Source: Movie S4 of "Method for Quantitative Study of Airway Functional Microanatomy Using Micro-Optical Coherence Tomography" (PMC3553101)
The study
The authors use micro-optical coherence tomography (μOCT), a label-free reflectance method with about 1-2 µm resolution, to film living airway surfaces in cultured human bronchial cells and excised trachea, and to measure liquid depths, ciliary beating, mucus transport and gland function.

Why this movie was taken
It is the gland function part of the work. It shows freshly excised normal swine trachea (labelled CFTR +/+) at room temperature, imaged around a single gland duct in the lamina propria. There is no dye; grey level is natural reflectance, and air gives no signal. Top panel: a cross-section over time, with a printed clock from 0 to 31.97 s (about 0.09 s per movie frame if evenly spaced). Bottom panel, labelled "3D morphology": apparently successive cross-sections through the tissue volume, so changes there may reflect scan position, not time; the paper does not explain this panel. Scale bar 10 µm (top).

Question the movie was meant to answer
Is there any movement of material in the gland duct and, if so, in which direction and how fast?

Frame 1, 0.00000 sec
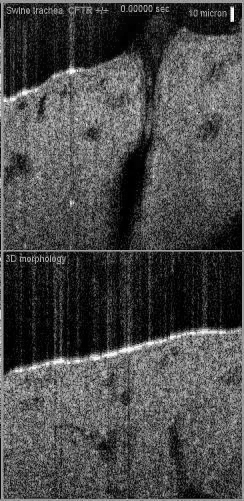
A submucosal gland of normal swine trachea opens here onto the airway surface through its duct. In such glands, serous cells secrete fluid, driven by chloride and bicarbonate transport that depends partly on CFTR, along with antimicrobial proteins, while mucous cells add mucins, chiefly MUC5B. The fluid hydrates the mucins and flushes them up the duct, and surface cilia carry the mucus away. This tissue has functional CFTR but has lost its central nerve supply and sits at room temperature, so any secretion is probably slower than in the living animal. The test is whether material in the duct moves, which way and how fast.

At time zero, the duct is open to the surface: a funnel-shaped mouth narrows into a neck, then widens into a lumen running obliquely into the lamina propria. Faintly scattering material fills the mouth, extends above the epithelium and continues as a thin strand through the neck, probably mucus joining duct to surface. The deeper lumen is almost signal-free, consistent with clear fluid, though air or weak signal could look similar. In the volume scan, the surface is unbroken, so this section misses the opening; a deep oblique dark band may be the duct or another cavity. One frame cannot reveal flow.

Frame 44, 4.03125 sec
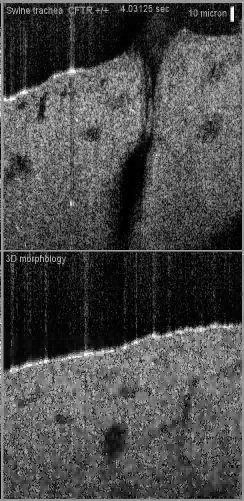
The gland is moving mucus outward, slowly: a pale plug in the lower neck, probably a condensed mucus strand, shifts about 1 µm toward the surface over these four seconds, roughly 0.3 µm/s relative to the duct wall. Its fine pale and dark features move together, which sets this apart from speckle flicker. The mouth, neck and deeper lumen keep the same calibre, so no squeezing of the duct is visible. In newborn pig glands, contractile myoepithelial cells wrap the acini but not the duct (PMC8794846), so a still duct says nothing about contraction deeper down. Fluid secreted behind the plug or traction from mucus at the surface could drive it; neither is shown directly here.

In the volume scan, the oblique band fades while a separate, compact low-scattering cavity becomes clearer. Cavities are unlikely to remodel this fast, so the section is probably moving through fixed anatomy, perhaps vessels or gland tubules. The surface there remains closed, with no duct opening yet.

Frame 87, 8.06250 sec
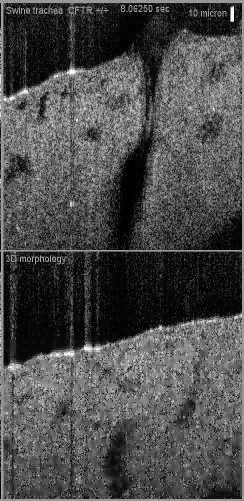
The mucus plug keeps creeping outward but more slowly, about 0.7 µm in these four seconds, or roughly 0.2 µm/s. It has not left the neck, and its pale strands hold their pattern as they shift, so the mucus moves as one body rather than being stirred in place. The duct walls stay still, and fluid could also be passing around the plug unseen, because clear secretion carries nothing to track. A slow pace is plausible for tissue without outside nerves: unstimulated sheep tracheal glands still secrete at around 0.1 nL/min each, even with their local nerves blocked (PMC4510617).

In the volume scan, the compact cavity gradually lengthens into a curved, deeper-reaching profile, while a smaller oblique cavity beside it becomes more distinct. This supports the earlier reading of sections passing through fixed, tube-like anatomy, either gland tubules or vessels. Neither cavity has yet been seen to join the surface.

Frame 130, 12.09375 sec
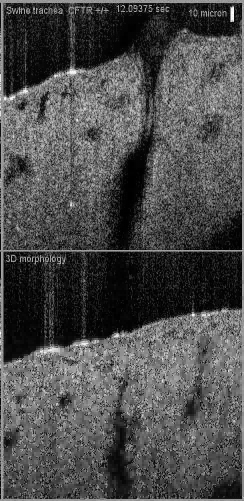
Outward transport in the duct speeds up: the mucus plug rises about 2 µm in four seconds, roughly 0.5-0.6 µm/s, and is now about 4 µm nearer the surface than at the start. Its pale strands keep their spacing as they climb, and the previously dark upper neck begins to receive them. The walls do not narrow, so the duct itself is not squeezing the mucus out. More fluid arriving from below or a loosened attachment could explain the faster pace, but the section shows neither.

In the volume scan, small low-scattering pockets appear above the deep cavity, line up, and then merge with it into a narrow channel that climbs toward the epithelium. This stepwise joining is what sections crossing a slightly winding tube would produce. The narrow upper part over a wider lumen resembles the duct's neck and deeper lumen, so the cavity is now more likely the edge of a gland duct than a vessel, though whether it is the same duct is unproven. The second oblique cavity also reaches shallower, but the epithelium remains closed over both.

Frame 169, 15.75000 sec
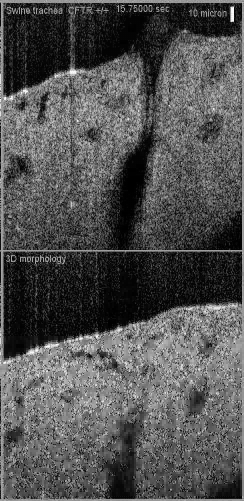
The gland carries its mucus plug another 2 µm outward at about 0.5 µm/s, for a total of roughly 6 µm in nearly 16 seconds. Places the plug once occupied in the lower neck darken behind it, as low-scattering contents, probably clear fluid, take its place. The walls keep their calibre and the tissue beside the duct keeps its fine texture, so the plug is travelling through the duct, and a drifting section would not explain it.

In the volume scan, the narrow channel climbing toward the epithelium fades and separates from the deep cavity. Small low-scattering segments then join into a thin arch running roughly parallel to the surface, just beneath the epithelium. Its shape and depth suit a subepithelial capillary or small venule, networks of which are known to lie there in airways, though a small gland tubule or tissue cleft is possible. The climbing channel led up toward this layer, so my reading of it as a duct neck is weaker; it may be a connecting vessel. The wider deep cavity persists and could still be gland lumen, but the epithelium remains closed above it.

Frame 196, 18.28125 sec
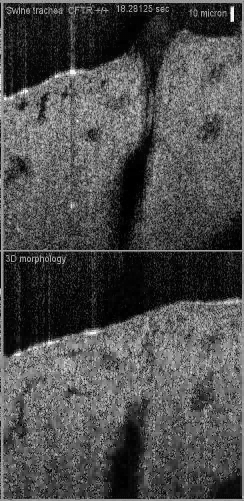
The mucus plug continues outward a little faster, about 1.6 µm in 2.5 seconds or roughly 0.6 µm/s, and has now risen 7-8 µm along a duct whose walls hold their calibre. Its leading end approaches the base of the funnel while its trailing end leaves the lower neck. The faint material at the top of the mouth does not travel with it, so a pull from above is less likely than a push from secretion below, though a strand outside this section could still be pulling.

In the volume scan, the subepithelial arch breaks into two separate pockets and then fades, as expected when sections leave a thin, curved vessel or tubule. Meanwhile the deep cavity becomes darker and more sharply bounded, and tapers upward. Its depth, tilt and position now closely match the duct's deeper lumen in the time series, with a similar small cavity beside it, so it is probably this same duct cut off-centre. That strengthens the gland-lumen reading I had left open. A faint low-scattering patch beneath the epithelium, above the lumen's tip, may be the edge of the neck, but no continuous channel joins them and the epithelium remains closed.

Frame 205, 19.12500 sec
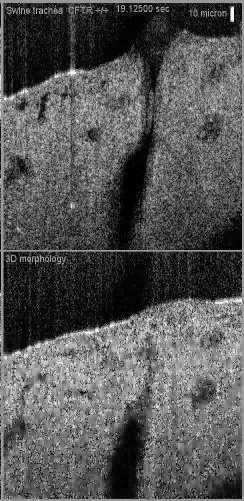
The gland duct's neck now comes into the volume scan, linking the deep lumen to the tissue just beneath the epithelium. The lumen's tapered tip extends upward along one side as a faint, narrow low-scattering streak. It becomes nearly continuous with the subepithelial patch that I had suggested might be the neck's edge. Its position and the abrupt change from wide lumen to narrow neck match the duct in the time series, and cavities on both sides now resemble their counterparts there, so this is very probably the same duct. The neck is probably faint because the section only grazes its wall or lumen. The join appears within a second while the lumen keeps its shape, which fits scanning through fixed anatomy better than a duct opening. The epithelium above is still closed, so the mouth lies in another section.

In the time series, the mucus plug keeps advancing toward the mouth between still walls, by about half a micrometre in less than a second, roughly 0.7 µm/s.

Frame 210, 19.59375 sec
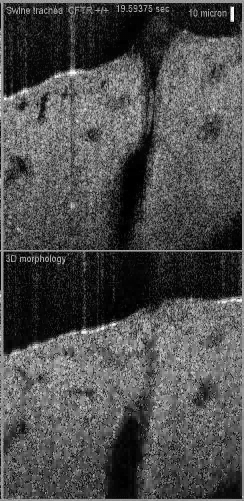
The gland duct's neck becomes a clearer link between the deep lumen and the tissue just under the epithelium in the volume scan, strengthening the reading that this is the same duct. Over about half a second, the faint streak broadens and darkens stepwise along a fixed path, as expected when sections move from the duct's wall toward its lumen. Directly above it, the epithelial surface loses its sharp, bright reflection and becomes ragged and slightly indented. This is probably the rim of the funnel-shaped mouth coming into section, since a sloping or mucus-coated rim would return less light, but no open passage through the epithelium is visible yet. The deep lumen keeps its shape, so nothing suggests that the duct is actively dilating.

In the time series, the mucus plug continues outward at roughly 0.7 µm/s, a step of only about 0.4 µm here, in line with its pace just before. It has now climbed 8-9 µm from its starting place while the duct walls have held theirs.

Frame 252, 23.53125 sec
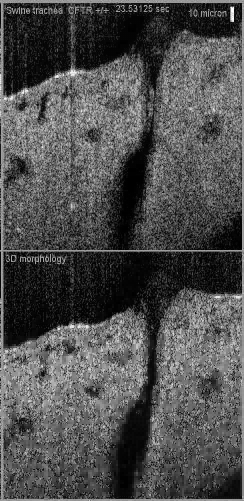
The gland duct now runs unbroken from the deep lumen through the neck to its mouth in the volume scan, confirming that this opening drains the lumen followed earlier. The surface notch deepens into a funnel as the grey neck gains sharp walls, then a pale strand with dark margins, and finally a narrow, dark channel. Small neighbouring cavities change profile too, coming to match those in the time series. Such coordinated change fits sections nearing the duct's axis, not a duct dilating. Faint material at the mouth extends above the epithelium, probably mucus. The neck's final darkness suggests mostly clear fluid in that section, with mucus perhaps confined to a strand beside it, though the two panels may not have been recorded at the same moment.

In the time series, the mucus plug makes its largest advance so far, about 3 µm in four seconds or 0.7-0.8 µm/s, and its leading end reaches the base of the funnel. The lower neck empties behind it into a dark lumen. The scan thus shows a continuous route for secretion, and the time series shows mucus moving outward along it.

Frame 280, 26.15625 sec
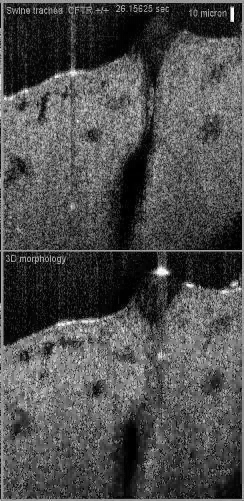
The volume scan passes through the duct's axis and out the far side, revealing how secretion sits within it. Near 24.4 s, the section closely matches the time series, including its small neighbouring cavities and pale neck strands. Just before this, the neck was dark. This supports fluid lying beside a mucus strand, although weak scattering alone cannot prove the composition.

The neck then greys over from below the mouth and separates from the narrowing lumen, as its wall comes into section; this is not a duct closing. The mouth remains filled with mucus-like material, whose top gains a bright cap above the epithelium. This is probably a mucus-air interface facing the beam, suggesting that secretion has domed out of the duct. The bright spot beneath it is probably a ghost of that reflection, not a rising clump.

In the time series, the mucus plug slows to about 0.4 µm/s, moving roughly 1 µm farther outward. Its leading end stays at the base of the funnel while the mucus behind still creeps up, so it may be meeting mucus already packed in the mouth.

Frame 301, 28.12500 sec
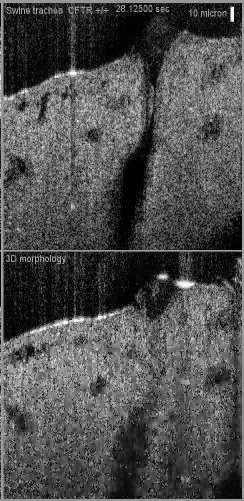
The gland's mouth proves wider than the duct it drains. As the volume scan moves farther off axis, the neck greys into tissue and the deep lumen fades, yet a shallow pocket remains in the epithelium, now with a closed floor. This outer funnel still holds faint, uneven material, with pale flecks and strands along its edges, so mucus probably collects there after leaving the neck. The bright cap gradually shrinks and sits closer to the rim, as expected where a mucus dome slopes down to the epithelium; it need not be collapsing or being carried away. The spot beneath the cap fades as the cap dims, supporting its reading as a ghost reflection.

Beneath the neighbouring epithelium, small cavities briefly join into a thin, surface-parallel line, then mostly disappear. This resembles the earlier arch and fits a subepithelial capillary network.

In the time series, the mucus plug still creeps outward, but at only about 0.3 µm/s, roughly 0.6 µm in two seconds. The plug has not yet entered the funnel, so its discharge onto the surface is not seen.

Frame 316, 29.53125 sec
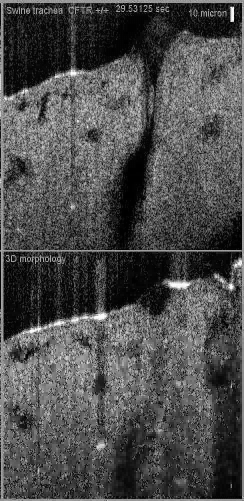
The gland's mouth is tapering toward its far edge in the volume scan. The shallow epithelial pocket narrows and loses most of the pale mucus-like strands it held, leaving a small, dark hollow. Its small cap sinks and fades against the rim. This fits sections passing the edge of a mucus-filled funnel, with thin fluid or air in its last recess, better than the gland emptying. The deep lumen persists only as a faint shade, cut off from the pocket by tissue.

Farther along the epithelium, a bright, kinked surface reflection grows, perhaps a mucus strand or surface fold. The tissue beneath it darkens in a vertical band, which is probably shadowing as well as a cavity already there, so it is not good evidence for a second duct.

In the time series, the mucus plug inches outward by another 0.6-0.8 µm, about 0.5 µm/s, between still walls. The unmoving bright speck in the tissue lies directly below a strong surface reflection and is probably its ghost, not secreted material.

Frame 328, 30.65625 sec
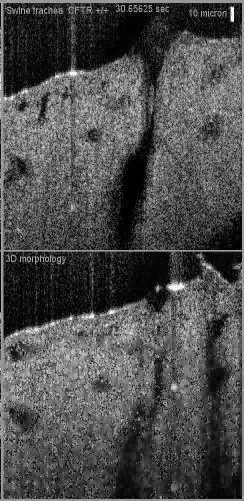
The gland duct probably bends or branches: in the volume scan its deep lumen, or a neighbouring tubule, returns as the mouth dwindles. The faint lumen darkens, then a narrow streak extends its tip upward in steps, stopping short of the surface hollow. Because that hollow keeps shrinking, the scan is not simply retracing the duct axis. Part of the streak could be shadow from a small bright reflection directly above it, but its lower end curves into the lumen, so a real passage probably contributes.

The dark band farther along now has a sharp, slanting upper end, unlike a purely vertical shadow. I should therefore revise my emphasis on shadowing: a tubule or vessel probably lies there, although its deeper part may still be shadowed. The surface strand above it lifts into a slanting line, as a mucus strand or fold would.

In the time series, the mucus plug is still creeping outward but covers only 0.3-0.4 µm, about 0.3 µm/s, and the duct walls stay in place.

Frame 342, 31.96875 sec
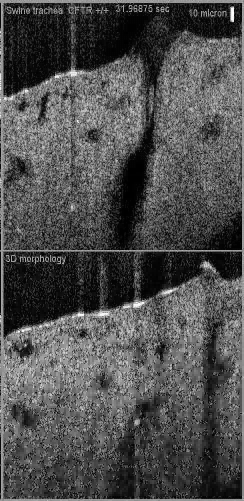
The duct's deep lumen appears to give off a kinked side passage: in the volume scan its tip hooks sideways and meets the narrow streak, which then breaks into isolated pockets as the lumen fades. The streak outlasts the small surface reflection above it, so shadowing alone cannot explain it. It is probably a branching gland tubule, though an adjacent vessel could overlap it. Meanwhile, the mouth's last hollow shrinks away and the epithelium becomes continuous, as expected when sections leave the opening.

The ghost reading also gains support: the old bright spot disappears, and a new one lies directly below another strong surface reflection. The band farther along straightens beneath the surface fold, so shadow probably contributes more than I last allowed, alongside a small cavity.

The time series ends with the mucus plug almost at rest, moving at about 0.1 µm/s. Over 32 seconds it has travelled 14-15 µm outward, an average near 0.45 µm/s, and it now lies just below the funnel with a nearly empty lower neck behind it. This normal gland was therefore moving mucus toward the surface, slowly and unevenly, though the plug itself had not left the duct.

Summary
Submucosal glands deliver fluid and mucins through ducts onto the airway surface. In other work, CFTR-dependent anion transport supplies fluid, mucous cells supply mucins, and surface cilia clear the mucus. Here, from 0 to 31.97 s, one duct stays open: a funnel-shaped mouth, narrow neck and wider, low-scattering lumen. A pale plug, probably a condensed mucus strand, travels outward along the neck while the walls keep their calibre. It starts in the lower neck, moves fastest at about 18-23.5 s, then slows to near rest just below the funnel, leaving the lower neck dark behind it.

The volume panel shows changing anatomy, very probably scan position. It crosses the deep lumen (about 12-18 s), neck (19.1-19.6 s) and mouth, giving a continuous route by 23.5 s and a near match to the time series around 24.4 s. Beyond the axis, a mucus-filled funnel lies under a probable domed mucus-air interface (26-28 s), then the epithelium closes (by 31.97 s).

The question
Yes. Material in the neck moves outward, from the deeper lumen toward the airway surface. The plug travels about 14-15 µm in 32 s relative to the duct wall, an average near 0.45 µm/s. Its pace varies: about 0.2-0.3 µm/s up to 8 s, 0.5-0.6 µm/s at 8-16 s, 0.6-0.8 µm/s at 16-23.5 s, then mostly 0.3-0.5 µm/s and finally about 0.1 µm/s. Its texture moves as one body while the tissue beside the duct keeps its own texture, so speckle or a drifting section does not explain the shift. The topmost mouth material does not visibly advance; the lower part perhaps creeps outward a few micrometres. The plug does not leave the duct in this time, and clear fluid, which scatters too little to track, could move at another speed. This is one unstimulated-looking gland at room temperature, so the rate is not a norm.

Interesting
1. The plug moves more than the mouth material above it, and a low-scattering lumen opens behind it. Secretion probably pushes it from below rather than surface mucus pulling it. Moderately sure of the contrast in movement, less sure of the cause. Test: add tracer beads and label mucins, then compare unstimulated, cholinergic-stimulated and CFTR-inhibited glands.

2. The plug slows as its leading end meets the funnel, where mucus appears to dome above the epithelium (26-28 s in the volume scan). Packed or tethered mucus may hold it back before cilia pull it away. In piglet trachea at 37 °C, mucus bundles on the surface travel at about 0.34 mm/min (PMC5596833), roughly twelve times faster than this plug, so leaving the duct may be a slow step. Fairly sure of the slowing, unsure of tethering. Test: film longer at 37 °C, varying ciliary beating and secretion separately.

3. Small cavities join into thin lines beneath the epithelium (15.75 and about 28 s), and a kinked passage nears the deep lumen (31.97 s). The lines may be capillaries; the passage may be a gland branch. Low to moderate confidence. Test: register the volume with endothelial and gland-cell staining, or perfuse vessels with a scattering tracer.

